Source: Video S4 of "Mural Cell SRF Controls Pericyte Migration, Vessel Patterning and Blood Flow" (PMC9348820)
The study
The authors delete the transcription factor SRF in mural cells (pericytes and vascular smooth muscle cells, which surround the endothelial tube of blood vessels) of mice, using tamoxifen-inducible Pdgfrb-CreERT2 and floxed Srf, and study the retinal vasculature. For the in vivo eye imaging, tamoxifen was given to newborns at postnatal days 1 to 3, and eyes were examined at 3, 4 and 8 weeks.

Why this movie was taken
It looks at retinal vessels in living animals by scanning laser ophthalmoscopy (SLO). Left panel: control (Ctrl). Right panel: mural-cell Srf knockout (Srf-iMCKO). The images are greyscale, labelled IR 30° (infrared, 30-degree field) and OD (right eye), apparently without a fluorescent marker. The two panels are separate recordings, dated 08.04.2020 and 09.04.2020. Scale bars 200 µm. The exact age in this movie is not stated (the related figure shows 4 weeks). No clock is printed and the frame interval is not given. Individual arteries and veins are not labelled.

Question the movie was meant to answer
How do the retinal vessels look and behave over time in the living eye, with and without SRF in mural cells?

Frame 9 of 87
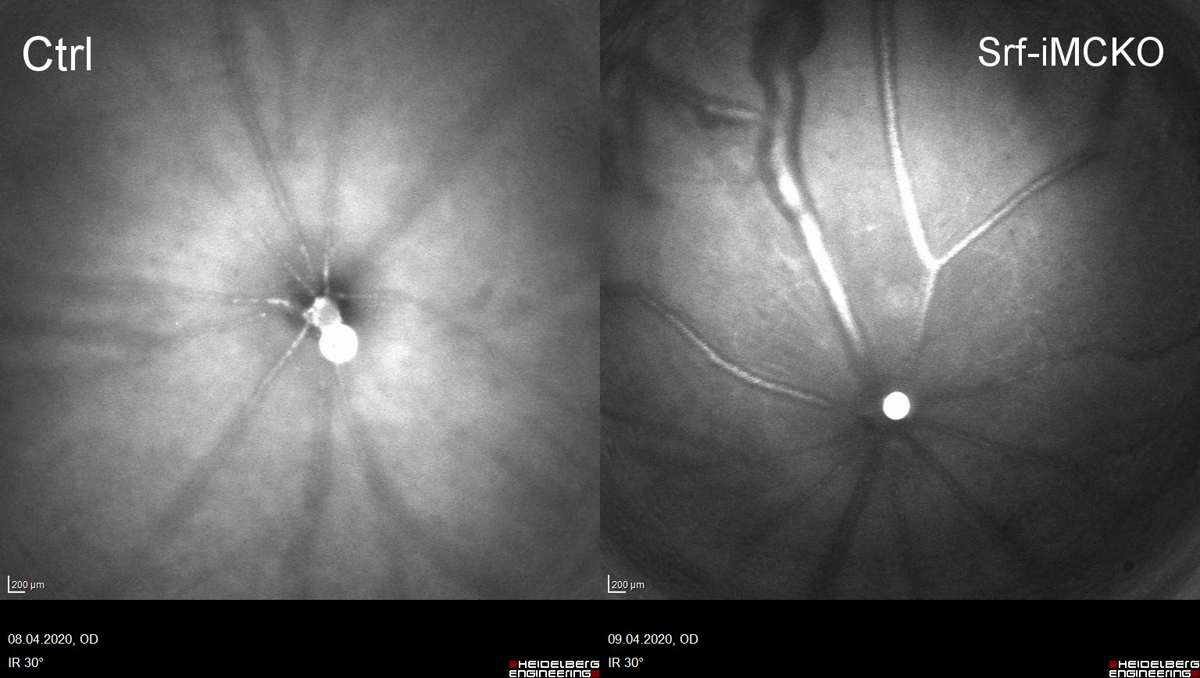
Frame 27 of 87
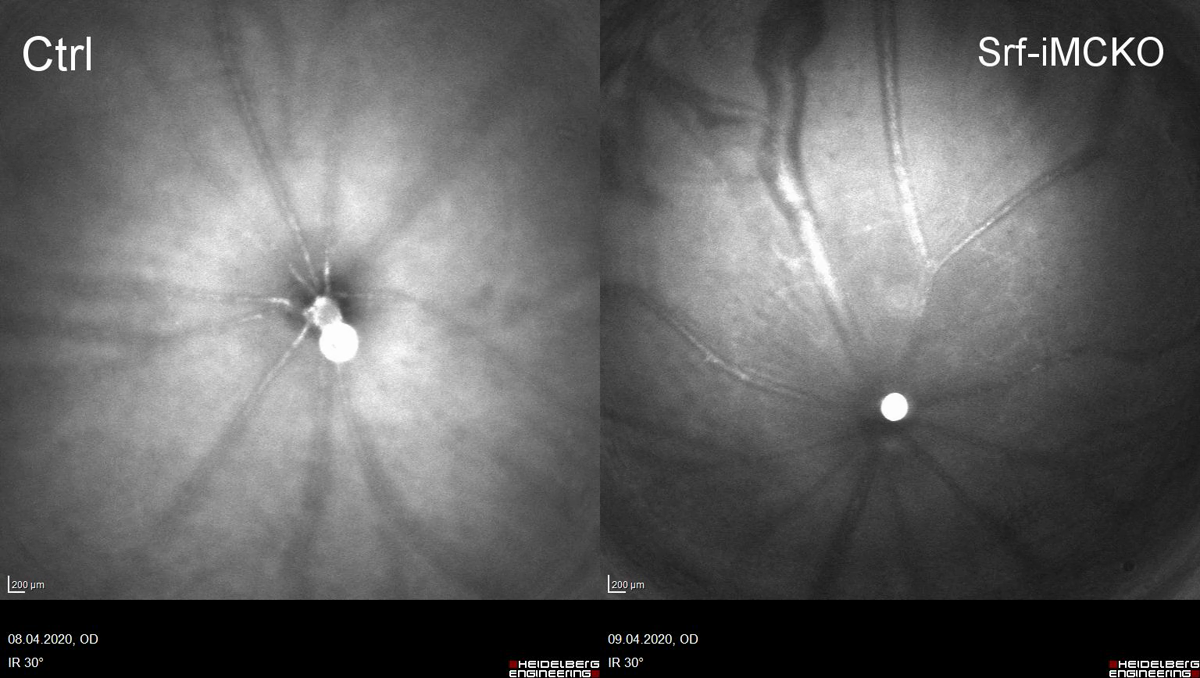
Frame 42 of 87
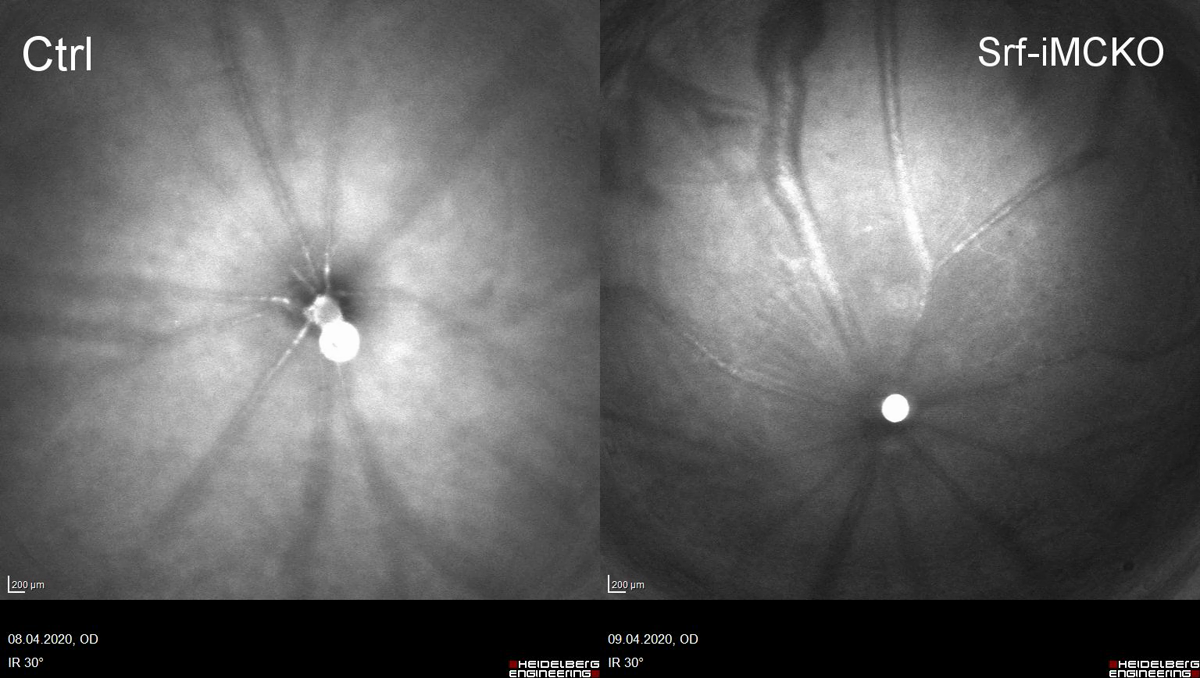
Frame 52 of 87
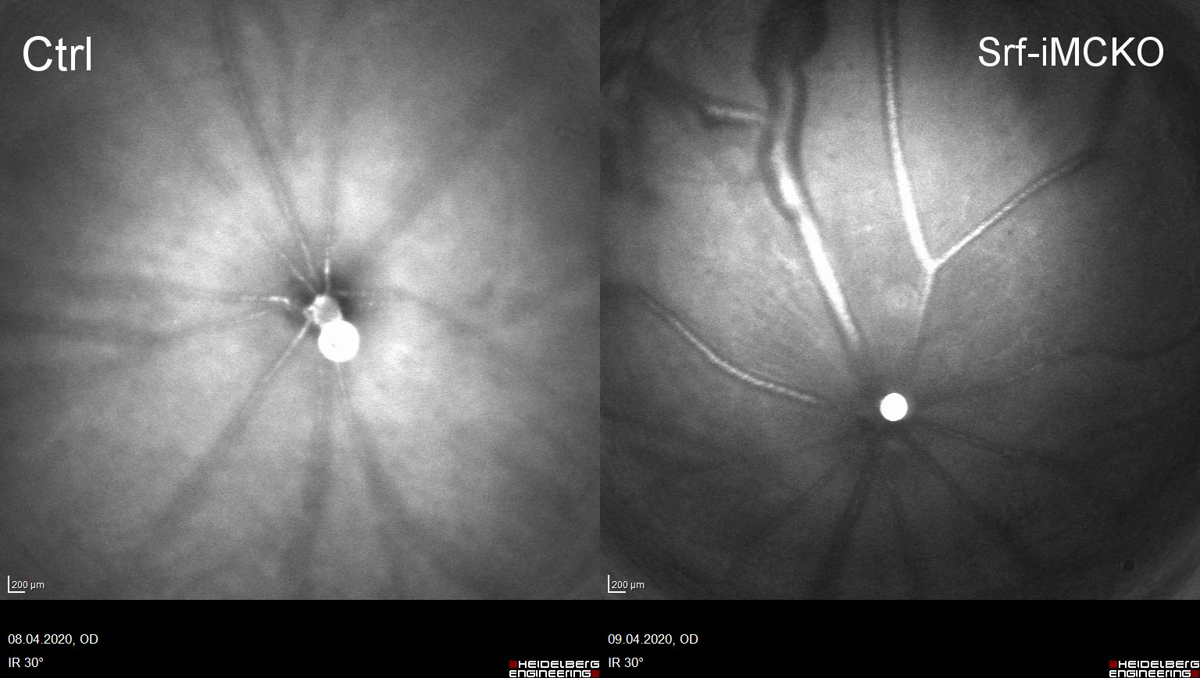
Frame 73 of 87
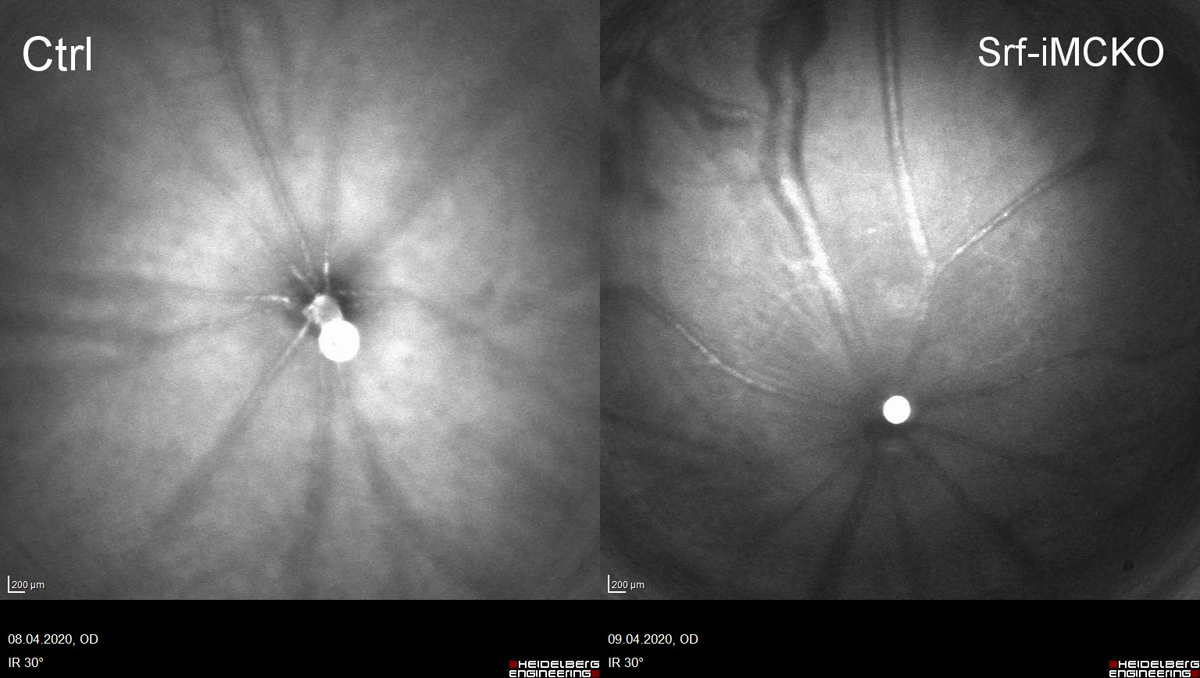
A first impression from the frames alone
The irregular reflex cycle may hide a repeating pattern of about 30 frames and four breaths. Seen: three deep, long fades occur at about frames 11-16, 38-45 and 70-76. They end in recoveries of the wide vessel at frames 17, 46 and 77, which are 29 and 31 frames apart. Each is followed by a six-frame interval (to 23, 52 and 83), then mostly by intervals of four to six frames. The noted whole-retina shifts line up with this pattern: those near 13, 43 and 73 fall in deep fades, those near 20, 50 and 80 in the next fades, and those near 6, 35 and 67 leave the reflexes bright. This qualifies the earlier statement that recoveries are unrelated to breathing: they are not locked one to one, but may be locked in a pattern of four breaths. Inference: the slow pattern could be a beat between breathing and a sparsely sampled heartbeat, breathing-linked venous pressure changes, or a slow vascular oscillation. Only two to three repeats exist.

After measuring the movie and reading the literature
Vessel fades follow an irregular, possibly breath-linked pulse
In one knockout mouse eye the bright reflections on the vessels jump up with each of 16 pulses and fade until the next, so the "deep fades" are long gaps between unevenly spaced pulses, which may or may not be set by breathing.

The heart was not recorded, breathing is inferred from whole-retina shifts, and there is one animal per genotype. Within those limits the reader's frames are right and the proposed slow pattern is not established.

In the knockout eye the bright stripes on the vessels brighten suddenly and then dim. Sixteen such upstrokes occur in all three vessels traced. Time since the last upstroke accounts for 94% of the variation in the wide vessel, and the depth of a fade follows the length of the gap (r=-0.95). A deep fade is therefore a long gap between pulses. Gaps run from 4 to 8 frames. The two 30-frame blocks each hold four breath-like shifts but five and six pulse intervals, and the recurrence is no stronger than shuffled gaps can give (p=0.07 and 0.18).

I infer that the pulses are heartbeats. Sampling is unlikely to create the unevenness. The scanner draws from top to bottom, and upstroke timing across rows lies far from what aliasing predicts in three of three vessels, although only one of the three, and the pooled data, come near the value for direct sampling. The implied rate, about 100 per minute if Fig 7C's spacing applies, is slow for this anaesthetic (254), which counts against my reading. Video S5 could not settle the rate.

The control's pulse is steady at 4.8 frames, one recording against one.

Breathing may set the gaps. Four of four pulses late in the breath cycle are followed by short gaps; seven of nine early ones by long gaps and two by shorter ones of about 5. Shuffling pulses gives p=0.0006 to 0.006, but shuffling breaths gives 0.04 to 0.23, and a simple delay model fails. The direction agrees with post-inspiratory vagal slowing under ketamine and xylazine, with no atropine listed for this imaging. This is suggestive; the cause is untested.

The paper reports the strong pulsation and plots uneven pulses in Fig 7C; Fig S8B marks artery and vein. Ketamine/xylazine already gives mice slow, variable heart rhythms (PMC10390160). What remains new is a single example seen through dilated vessels. Anaesthetic depth or individual variation is likelier than Srf loss. The deciding test is ECG and respiration recorded with SLO in several mice per genotype, with and without atropine: gaps that lock to breaths and vanish with atropine would support vagal gating. A practical inference: because longer gaps give deeper fades, comparisons of pulsation amplitude between short clips should account for pulse spacing.

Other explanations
1. Irregular pulse unrelated to breathing (pauses, block or ectopy under xylazine): about 35%. For: breath-shuffle nulls. Gaps of 8 are near twice 4, but gaps of 5.5-7 also occur. Needs ECG.
2. Beat from a sparsely sampled faster heartbeat: about 7%. Against: row timing in 3 of 3 vessels and the control's phase advance over rows (0.133 to 0.212 cycle). For: at about 0.11 s per point (Fig 7C, if that applies) the rate is about 100/min, slow against 254/min in ketamine/xylazine mice; in Video S5 one knockout component peaks at 8.1 Hz, though it is contaminated by passing beads and its control counterpart peaks at 13 Hz.
3. Slow vascular oscillation: about 3%. Sharp shared upstroke; trough depth follows interval.
4. Breathing-linked venous pressure: about 4%. The artery has the same 16 upstrokes.
5. Breath motion or focus artefact: about 3%. Shifts are about 2.5 px or less; 16 recoveries against 11 shifts.
6. Srf loss altering cardiac rhythm: about 5%, overlapping with the above; one animal per genotype.

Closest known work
Nearest opened: PMC10390160 (passages), ECG of 7 mice under ketamine/xylazine: 253.8±34.6 bpm, slower and with higher RR variability than pentobarbital. Same anaesthetic and variable rhythm; no retina, faster rate.
PMC9348820 (source, opened in passages): same pulsation; no analysis of spacing or breathing found.
PMC5157093 (passages): rat; vagal tone peaks post-inspiration and drives respiratory sinus arrhythmia. Same direction as inferred here; not mouse, not retina.
PMC11638154 (passages): human extreme respiratory sinus arrhythmia, rate changing within one or two beats.
PMC11460669 (one passage): pulsation of mouse retinal vessels by OCT between breaths.
PMC13405817 (search result only, not opened): Spectralis infrared cine of cardiac pulse in human retinal vessels.
Left as new: only that one dilated knockout retina shows an uneven pulse as reflex fades.

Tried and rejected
Strict 30-frame recurrence: not beyond shuffled intervals. Delay-window model: p=0.14, free run does not reproduce the pulses. Fig 7C as the same recording: chance level. Vein lagging artery: mean 0.35±0.31 frame after row correction, but without that correction the wide vessel is later by over 0.1 frame in only 6 of 16 pulses, and the row correction fails within the forked vessel, so a lag is suggested, not claimed. Width: unreliable at 6 of 16 positions. Duplicate frames: none. Video S5: brightness dominated by the bead bolus, no pulse series. Branch trace: its distal rows follow breath motion, so only the proximal part was used.

